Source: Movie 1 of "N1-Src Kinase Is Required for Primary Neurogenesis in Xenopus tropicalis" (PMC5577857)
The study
The authors study n1-src, a neuronal splice variant of the tyrosine kinase C-Src, in early development of the frog Xenopus tropicalis. They inject antisense morpholinos (MOs) that block splicing of the n1-src microexon, or a standard control MO, into both sides of two-cell or four-cell embryos, and later test the embryos' behaviour.

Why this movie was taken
It is the control recording at Stage 28 for the touch assay; companion movies show n1-src MO embryos and a later stage (41). Embryos here received 10 ng of standard control MO. In the assay a stationary embryo is lightly touched on its side with the tip of a pair of forceps. The reflex tested involves sensory neurons, interneurons and motor neurons driving muscle. Single view from a video camera, with no fluorescent marker. The caption says real time; no clock, frame interval, labels or scale bar is given. The number of embryos and touches is not stated, and no embryo is evident in the first or last frame.

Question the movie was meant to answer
How, if at all, do control-injected Stage 28 embryos move when touched?

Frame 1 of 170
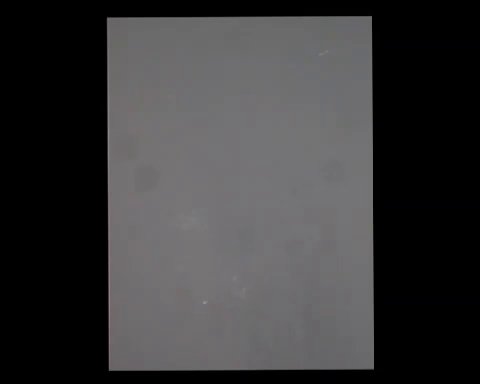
The system under test is the touch reflex of a Stage 28 *Xenopus tropicalis* tailbud embryo, one of the first working circuits its young nervous system builds. In Xenopus generally, Rohon-Beard sensory neurons in the dorsal spinal cord send fine endings into the trunk skin. A light touch makes them fire and excite spinal interneurons, some of which carry the signal across the midline to motor neurons. These release acetylcholine onto the segmented myotomes, so the trunk typically bends away from the touched side. Around this age the circuit is still maturing, and responses in related Xenopus embryos range from a single flexion to coiling or the beginnings of swimming, which needs contractions alternating between the two sides.

The forceps touch will probe that whole chain at once, so movement shows that the pathway works, whereas failure could lie in skin sensation, wiring, synapses or muscle. These embryos carry standard control morpholino, so n1-src splicing should be intact and their response sets the baseline for the knockdown.

No embryo or forceps can be made out in the dish yet, only a nearly featureless background with faint specks. The reflex has therefore not been tested, and this frame says nothing about the embryos' resting posture or spontaneous activity.

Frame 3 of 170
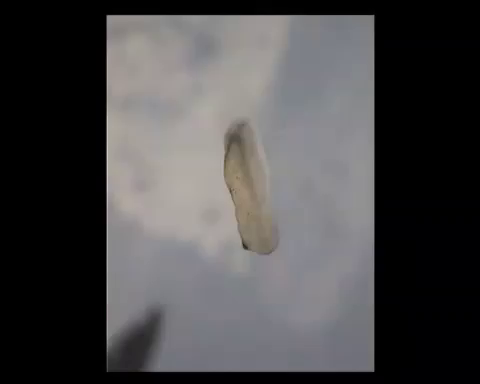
The touch circuit is still untested here: a tailbud embryo now lies in view with its trunk almost straight, and the out-of-focus forceps tip is clear of its skin. The myotomes show no strong one-sided contraction, which would curl the body or, if the bend ran along the line of sight, make it look shorter. That fits a resting embryo, although one posture cannot prove that it is motionless. Its sudden appearance reflects a change of scene, not the embryo swimming in.

The embryo appears to lie on its side. The dark spot at the blunt end is probably the cement gland, the mucus-secreting organ under the head, so the tapered opposite end would be the tail bud. The pale bulk along the belly is probably yolky endoderm, with the muscle and spinal cord along the opposite, dorsal edge. In Xenopus at this age, muscle and its innervation mature from head to tail, so the front of the trunk would be expected to lead any bend.

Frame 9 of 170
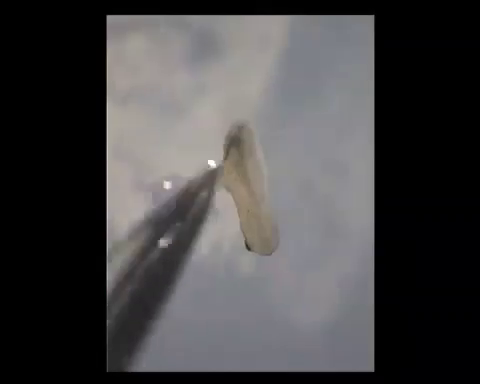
The touch circuit is about to be stimulated, but skin contact is not yet established. The embryo held the same straight posture as the blurred forceps came alongside its belly-side flank in the rear half of the body, which supports the earlier reading of rest: its motor neurons drove no visible spontaneous bending. Bright glints now appear around the tip for the first time, so it is probably just breaking the water surface above the embryo. If the tip goes on to reach the skin, Rohon-Beard endings, which cover trunk and tail in *Xenopus* (PMC9810627), should fire and excite neurons in the spinal cord.

The belly contour is slightly reshaped, its pigment specks are lost from view and the cement gland seems to shift a little. A dimpled water surface bends light and could produce all of this without touching the embryo; a passive dent or the start of a contraction cannot be excluded. No clear bend has formed, so this is not yet a test of the reflex.

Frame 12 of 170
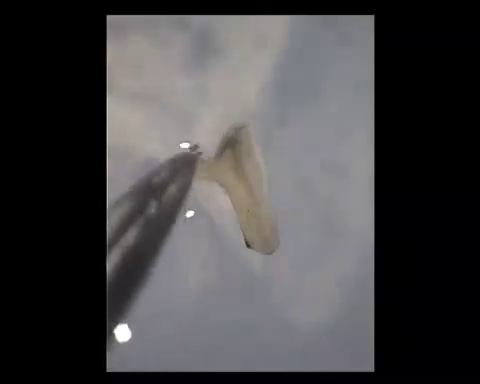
The touch circuit shows no clear motor output, and it may not yet have been touched at all. The head and cement gland stay in place and the dorsal edge, over the myotomes, keeps its line. One-sided myotome contraction strong enough to coil the trunk should swing the head or tail, or shorten the body if it bent toward or away from the viewer.

The main change is a pale extension of the belly-side flank that lengthens step by step toward the tip as the forceps draw back. It follows the forceps while the body hardly moves, so it is probably not muscle-driven. The tip is still blurred and ringed by glints, so the likeliest reading is a meniscus around the metal that bends light and stretches the embryo's image; skin or sticky surface material clinging to the metal is possible. The rear end looks slightly narrower and more slanted, which the same distortion could produce, though a weak flexion cannot be excluded.

This stillness is therefore not a failed reflex: the skin endings may have received no stimulus.

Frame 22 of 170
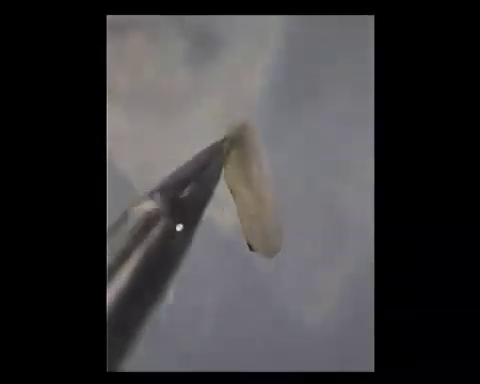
The touch circuit probably gets its first real touch here, and the trunk does not bend. The forceps return to the belly-side flank, closer to the tail, and their tip comes into focus, so it has probably gone below the surface to the embryo's level and reached the skin. The head, cement gland and dorsal edge hold their positions, and the body keeps its length. The myotomes therefore produce no visible one-sided contraction, either as the tip arrives or while it rests there.

In older *Xenopus* embryos, Rohon-Beard cells fire only briefly at the onset of a touch, so steady contact would probably add little drive. If these endings fired, their input may not have brought the swimming circuit to threshold; contact this far back may also meet less mature endings or muscle. A weak tail flexion could be hidden behind the forceps.

The pale flank extension vanishes in one step as the tip sharpens, leaving a smooth, pigment-speckled belly edge. That fits a distorted view through the water surface better than stretched skin.

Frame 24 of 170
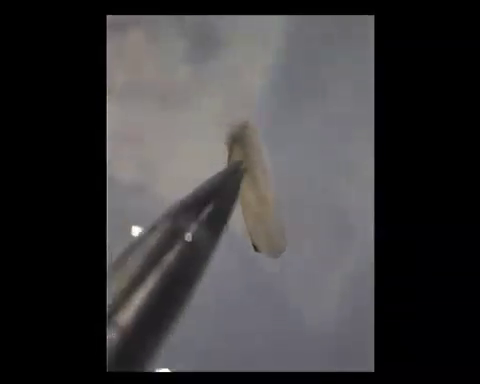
The touch circuit still produces no clear motor response as the forceps press on a new patch of belly-side flank, farther from the tail. The head and cement gland appear to shift slightly away from the metal while the tail end stays nearly in place. This happens in one step as the tip arrives, then holds. The trunk stays straight, so the embryo was probably pushed and pivoted about its tail, although light bent at the disturbed water surface could shift the image this little; a very weak flexion could also be missed.

The tail is now uncovered and not curled, which weakens the idea that the forceps were hiding a flexion there. Moving the stimulus forward has not yet helped either, so an immature tail region alone looks a less likely explanation for the silence.

If this embryo lies on its side, left-right bending would run largely along the line of sight. The body has not shortened as a strong coil toward or away from the camera would make it.

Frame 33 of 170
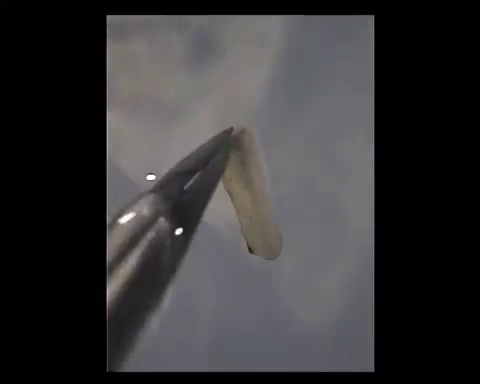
The touch circuit still drives no clear bend, although the forceps tip moves tailward along the belly-side flank and ends beside the tail bud. If the metal stays on the skin, it would sweep across fresh Rohon-Beard endings. That should be a stronger stimulus than holding one spot, because these cells respond mainly to contact onset. Overlap in a single view cannot prove continuous contact, however.

The head and cement gland shift slightly back toward the forceps side, and the uncovered belly edge looks more rounded. No C-shaped coil or alternating bend accompanies this, so the embryo was probably dragged or rolled a little, or relaxed as the push eased, or only its image shifted as the water surface moved with the metal. A weak flexion along the line of sight remains possible.

Silence at several apparent contact sites makes a poorly chosen patch a weaker explanation. A high threshold in the swimming circuit, weak synapses or immature muscle all remain possible, and these frames cannot separate them.

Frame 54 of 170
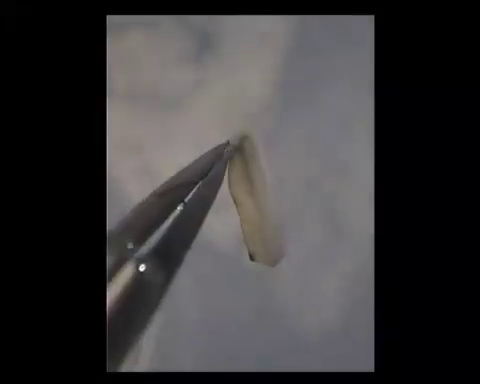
The touch circuit still gives no visible motor output as the forceps stay over the tail region, then slide off its belly edge and remain beside it. The uncovered tail is straight, and the head and tail shift together by a small amount along the body axis, toward the head end. The forceps drift the same way, so the embryo was probably nudged passively or the view moved slightly; swimming would need alternating bends, and none appear.

The body keeps its length, which again argues against a strong coil hidden along the line of sight. The head outline turns from rounded to more angular and the lengthwise line between the probable muscle and yolk looks sharper. A slight roll could explain both, but blur and compression also affect these edges.

Reflexes in older *Xenopus* embryos begin within a fraction of a second, so continued stillness makes a merely delayed response less likely, without showing which link is silent.

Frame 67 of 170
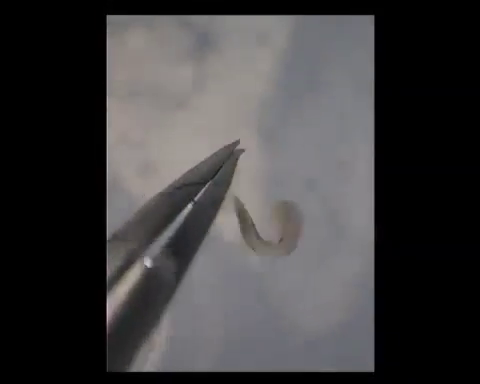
The touch circuit has now driven a strong response, and it already includes bends of opposite sense. The forceps slide tailward to the tail tip while the embryo stays straight; in the next recorded step the myotomes throw the trunk into a compact ball, about half its resting length. The body then opens, arches shallowly the opposite way with the head swung out, and in the current frame has curled back into a U. The forceps barely move meanwhile, so muscle, not a push, must bend the body.

The reversals suggest that left and right myotomes are taking turns, faster than the recording resolves, rather than one side holding a single contraction. The body has rolled, bringing left-right bending into view, so neither the first contracting side nor every reversal is certain.

The fresh slide over tail skin probably excited Rohon-Beard endings enough to start the motor circuit, although a spontaneous contraction that happened to coincide cannot be excluded. The motor neurons and muscle can evidently work, so the earlier silence reflected insufficient drive, not muscle too immature to bend the trunk.

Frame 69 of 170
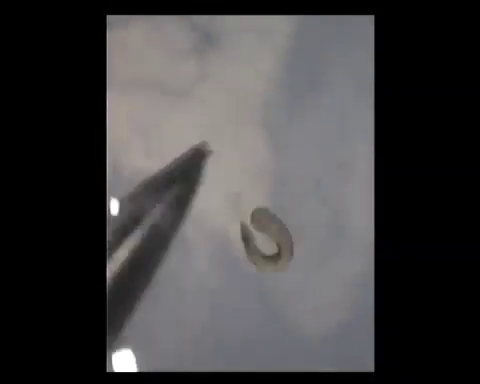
The myotomes on the inner side of the bend keep shortening, and the embryo tightens from an open U into an almost closed coil, with its head close beside its tail tip. This happens in a single visible step as the forceps pull away, so the metal cannot be holding or pushing the body into this shape. The contraction is the embryo's own, which strengthens the reading of a motor response. The apparent pause just before is a repeated video frame, not muscle holding still.

The bend deepens on the same side as the U, so after the earlier reversal one side's motor neurons are probably driving their muscle strongly while the opposite side stays weak or silent. In older *Xenopus* embryos, crossed inhibition keeps the two sides alternating, but whether it acts here cannot be seen. Nearly the whole trunk joins the curve, suggesting recruitment along many segments, although head-to-tail spread is not resolved. This is the second deep coil of the response; bends this large move the body little, unlike the shallow waves of steady swimming.

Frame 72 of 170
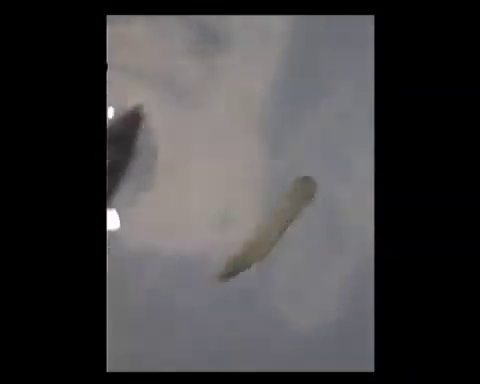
The contracted myotomes have released their bend, and the embryo springs from an almost closed coil to an elongated trunk in one recorded step. The forceps are clear of the body and still withdrawing, so they did not pull it straight. Inner-side motor drive has probably stopped or weakened, letting the muscle relax while the stiff notochord and surrounding tissues recoil. Contraction on the opposite side may also have helped, since passive recoil and active straightening look alike here.

The trunk first opens into a shallow S, with its front and rear curving opposite ways, then flattens over the next two frames to leave only a slight curve. This could be a weak bend travelling along the body, as in *Xenopus* swimming, or just uneven uncoiling. The reversals before the coil favour some alternating drive. No deep opposite bend or clear forward travel follows here, so the response so far is a short series of coils and reversals that has not yet become swimming. Events between frames may be missed.

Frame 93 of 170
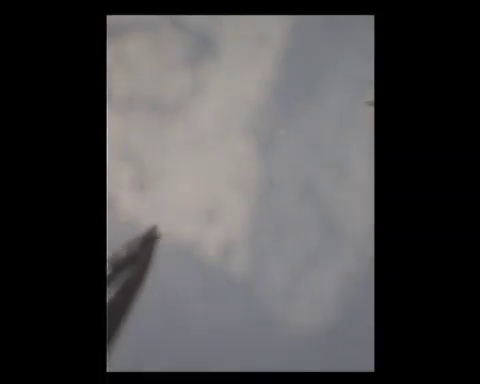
The motor circuit keeps going beyond the first coils, and the embryo travels away headfirst, cement gland leading, until only a sliver, probably the tail tip, remains in view. The forceps stay well clear of it, so no push explains the travel.

The front of the trunk curves to one side, then in the next recorded step the whole body curves the other way and straightens. It collapses again into a compact ball with the cement gland facing the viewer, reopens, folds sharply at the front and then flexes its tail repeatedly as it leaves. Reversing bends with forward progress suggest that left and right myotomes are taking turns, while the recurring deep bend shows that coiling and swimming are still mixed. The body also rolls, so the contracting sides and a true head-to-tail wave are not certain.

In *X. tropicalis* embryos the skin bears beating cilia (PMC9988884), which may add slow gliding but cannot explain the bending. Since no new touch occurs, the activity probably outlasts the sensory input, as in older embryos, where excitatory interneurons sustain the rhythm and crossed inhibition alternates the sides.

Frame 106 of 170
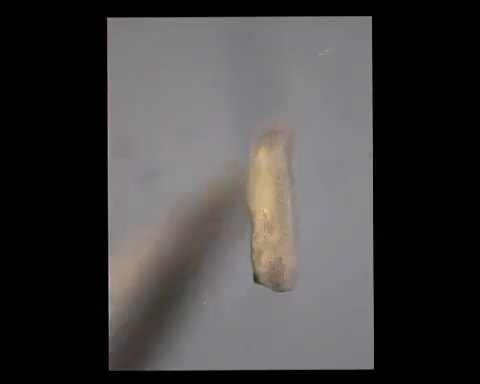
The touch circuit is reset to a new starting point, with an embryo at rest. The swimming embryo first leaves view entirely, so its motor output carried it at least that far, but the movie then cuts and the end of that episode is not shown. Whether this is a second animal or a repeat on the first cannot be told.

The embryo now lies straight on its side, with a probable cement gland at the blunt head end and a pale, yolky belly facing the forceps. Its uncovered head and tail hold position as the forceps cross over it and pull back until the tip sits beside the rear belly flank. The motor neurons therefore drive no visible spontaneous bending, and the passing shade has not triggered a response.

The belly bulge looks flatter beside the tip, most simply because the blurred metal overlaps it, though a light dent is possible. The forceps are well out of focus and no glints ring the tip, so it is probably still above the water, and contact with Rohon-Beard endings is not established.

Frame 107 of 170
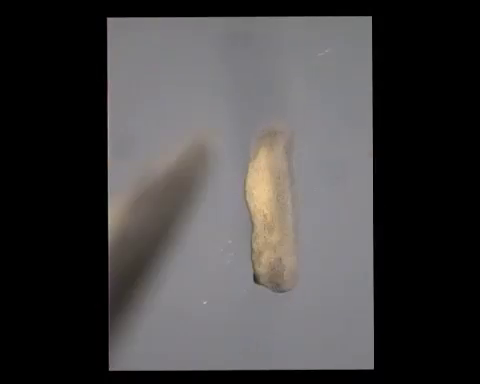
The touch circuit still produces no visible motor output as the forceps draw away from the rear belly flank. The head, cement gland, dorsal edge and tail all stay in place, so the myotomes have not begun a bend strong enough to see. A weak flexion along the line of sight could be missed.

The uncovered belly now has a full, rounded edge, so the flattening noted before did not last. Either the blurred metal was simply hiding the bulge, which is probably the simpler reading, or the skin and soft yolky endoderm were lightly dented and sprang back. Neither requires muscle.

Because the body did not shift or turn when the tip was beside it, any contact was gentle, and it may have missed the skin altogether. This stillness is therefore not a failed reflex: Rohon-Beard endings may not have been stimulated, and a single frame step is too short to rule out a delayed response.

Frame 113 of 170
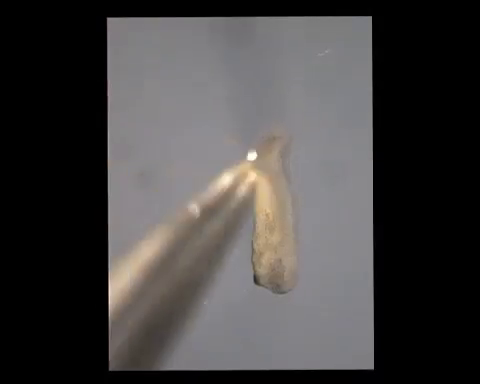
The embryo's touch circuit is still at rest as the forceps come down toward it: the embryo stays straight and still, and the myotomes produce no definite bend. The tip sharpens somewhat and a bright glint appears beside it, so it has probably just met the water surface above the rear belly flank. This supports the view that it was hovering above the embryo earlier and that the earlier stillness was no failed reflex.

The yolky belly bulge disappears beside the tip within a single step, while the head and cement gland stay in place. The tail base also narrows, and its dorsal side looks slightly hollowed. Light bent by the dimpled water surface would explain this best, because the change is local and arrives with the glint. Light pressure on the soft endoderm is possible, and the first moment of a myotome contraction cannot be excluded. Rohon-Beard endings in this skin should fire when the metal reaches them, but that is not yet established, so the absence of a coil says nothing about the reflex.

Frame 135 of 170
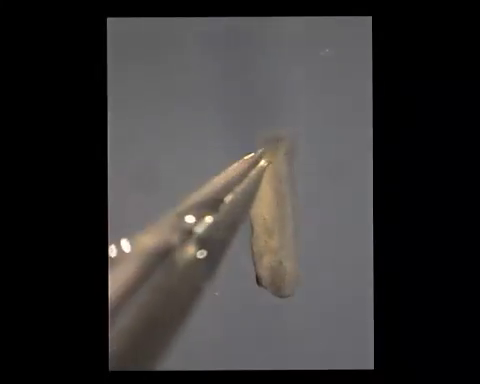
The touch circuit still produces no clear bend, although by now the forceps tip has sharpened at the embryo's level and probably rests on the rear flank, shifted slightly tailward. The trunk remains straight, and the head and cement gland keep nearly their positions. Real skin contact probably began only late in this stretch, once the tip had passed through the water surface, so the silence covers a short contact rather than a long one. If Rohon-Beard endings here adapt quickly, as in older *Xenopus* embryos, they would fire mainly at touch onset and leave the swimming circuit below threshold.

The hollow along the dorsal side of the tail base disappears, so it was probably not the start of a contraction. The belly first looks pinched, then swells smoothly toward the metal, then regains its speckled edge as the tip comes into focus. A speck lying still on the dish is streaked and displaced over the same period, so the water surface bent by the forceps probably distorted the view; neither muscle nor squeezed yolk is needed.

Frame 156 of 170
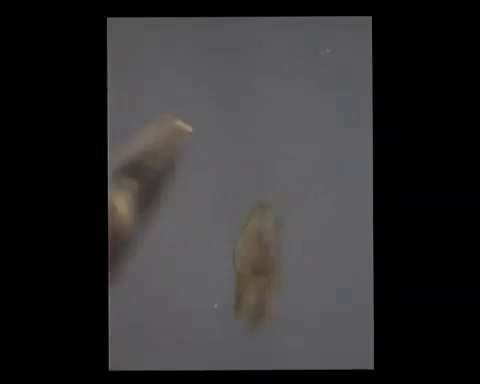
The touch circuit fires again, just after a fresh push. The embryo lies straight with the forceps at its tail; the tip then shifts headward and carries the whole body forward by about a twentieth of its length. In the next recorded step the trunk bends with its tail swung dorsally and blurred. It then appears shortened, and after that forms a compact coil with the dark spot, probably the cement gland, facing the viewer. The forceps barely move as the bend begins, so muscle must make it. The embryo has also rolled, and the contracting side cannot be assigned.

The coil then opens into an elongated, blurred body lying farther along the original headward direction, while the forceps withdraw. Release probably combines muscle relaxation, body recoil and perhaps opposite-side contraction. Alternating bends are not resolved yet.

A second coil during tail contact makes coincidental spontaneous activity a less likely explanation for the first. The push probably re-excited Rohon-Beard endings that held contact had left quiet. Excitation could also have built up over earlier contact: in hatchlings, hindbrain neurons sum touch input for up to a second before swimming (PMC6292811).

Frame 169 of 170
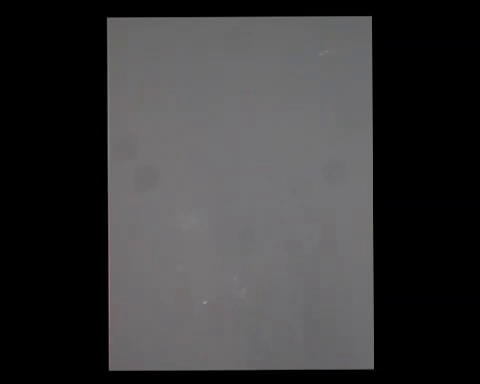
The second coil also gives way to locomotion: the embryo travels headfirst along roughly its original headward line until it leaves view, its rear end advancing about a tenth of a body length per recorded step. The forceps have already withdrawn and a stationary speck rules out camera drift, so activity again probably outlasts the touch. Pale material drifts behind it in the same direction, suggesting that the swimming body has set water moving.

The animal still swims on its side, yolky belly to one side and probable cement gland ahead, so left-right bends run largely toward and away from the viewer. The rear end switches between blunt and dark and paler and tapered on successive recorded steps, and while the whole body is in view it looks long, then short. This is what a tail swinging alternately toward and away from the viewer would produce, so alternating left-right contraction is likely, although blur and sparse sampling hide the full rhythm.

In both trials a control-injected embryo coils and then leaves, showing a working touch-to-muscle response, though several apparent contacts produced no visible bend. How *n1-src* loss would alter this cannot be judged from controls alone.

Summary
In *Xenopus*, skin touch excites Rohon-Beard neurons, which drive interneurons, hindbrain and spinal swimming circuits and motor neurons, and the myotomes then bend the trunk. This movie shows only the touch and the movement; no clock is given, so times are frame numbers, and every sixth frame is a repeat.

In the first trial the embryo rests straight (frame 3). The forceps probably only break the water surface at frames 9–18, bending the embryo's image; from frame 19 they appear to touch flank and tail without a clear bend. After they slide to the tail tip, the trunk balls up at frame 64, arches the opposite way at 66, curls into a U at 67, coils tightly at 69 and springs open at 70–72. Reversing bends and another compact coil (81) follow, and the embryo swims headfirst almost out of view by frame 93.

After a cut, an embryo rests again (frames 97–112). The forceps break the surface near frame 113 and probably reach the skin by about frame 130. They push the body headward at 148–149; it bends at 150, is coiled at 153, reopens and has swum off by frame 168. Frame 1 is the same image as the last one, so it is not a pre-touch view.

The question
Control-injected Stage 28 embryos can answer touch with strong whole-trunk coils, quickly reversing bends and headfirst swimming. The movie answers this partly. Frames 63–72 show the first coils and reversals most clearly, frames 75–90 swimming mixed with coiling, and frames 149–167 the second response. In both trials the forceps hardly move as the coil begins, so muscle must bend the body.

Reliability, latency and response to the touched side remain unclear: some contacts bring no bend, contact is uncertain in a single view, the frame interval is unknown, and the two trials may use one animal. The movie does not show what n1-src does.

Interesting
1. Both coils come just after the forceps move against the tail: a tailward slide in the first trial, a headward push in the second. Fresh movement may re-excite Rohon-Beard endings that steady contact leaves quiet. Alternatively, earlier weak inputs may have summed; in hatchling *Xenopus laevis*, touch excitation builds up in hindbrain neurons for up to a second before swimming (PMC6292811). My confidence is low with two trials. Calibrated single, repeated and sliding touches at set sites, with Rohon-Beard and hindbrain recordings, would separate these.

2. Locomotion continues after the forceps leave, so motor activity probably outlasts the sensory input. My confidence is moderate in both trials. High-speed video and motor nerve recordings after a timed touch, with glutamate receptors blocked, would test whether excitatory interneurons sustain it.

3. Deep coils and opposite bends are interleaved from the start, rather than one long one-sided bend giving way to swimming. This may be an immature swimming circuit whose bends are still large. It may instead resemble struggling, a second rhythm; in older tadpoles repetitive skin stimulation recruits extra interneurons and suppresses the swimming-drive neurons (PMC5494356). The reversals are clear, though rolling leaves the sides uncertain, and the cause is a guess. Paired left-right motor recordings across stages, after single and repeated stimuli, could test it.

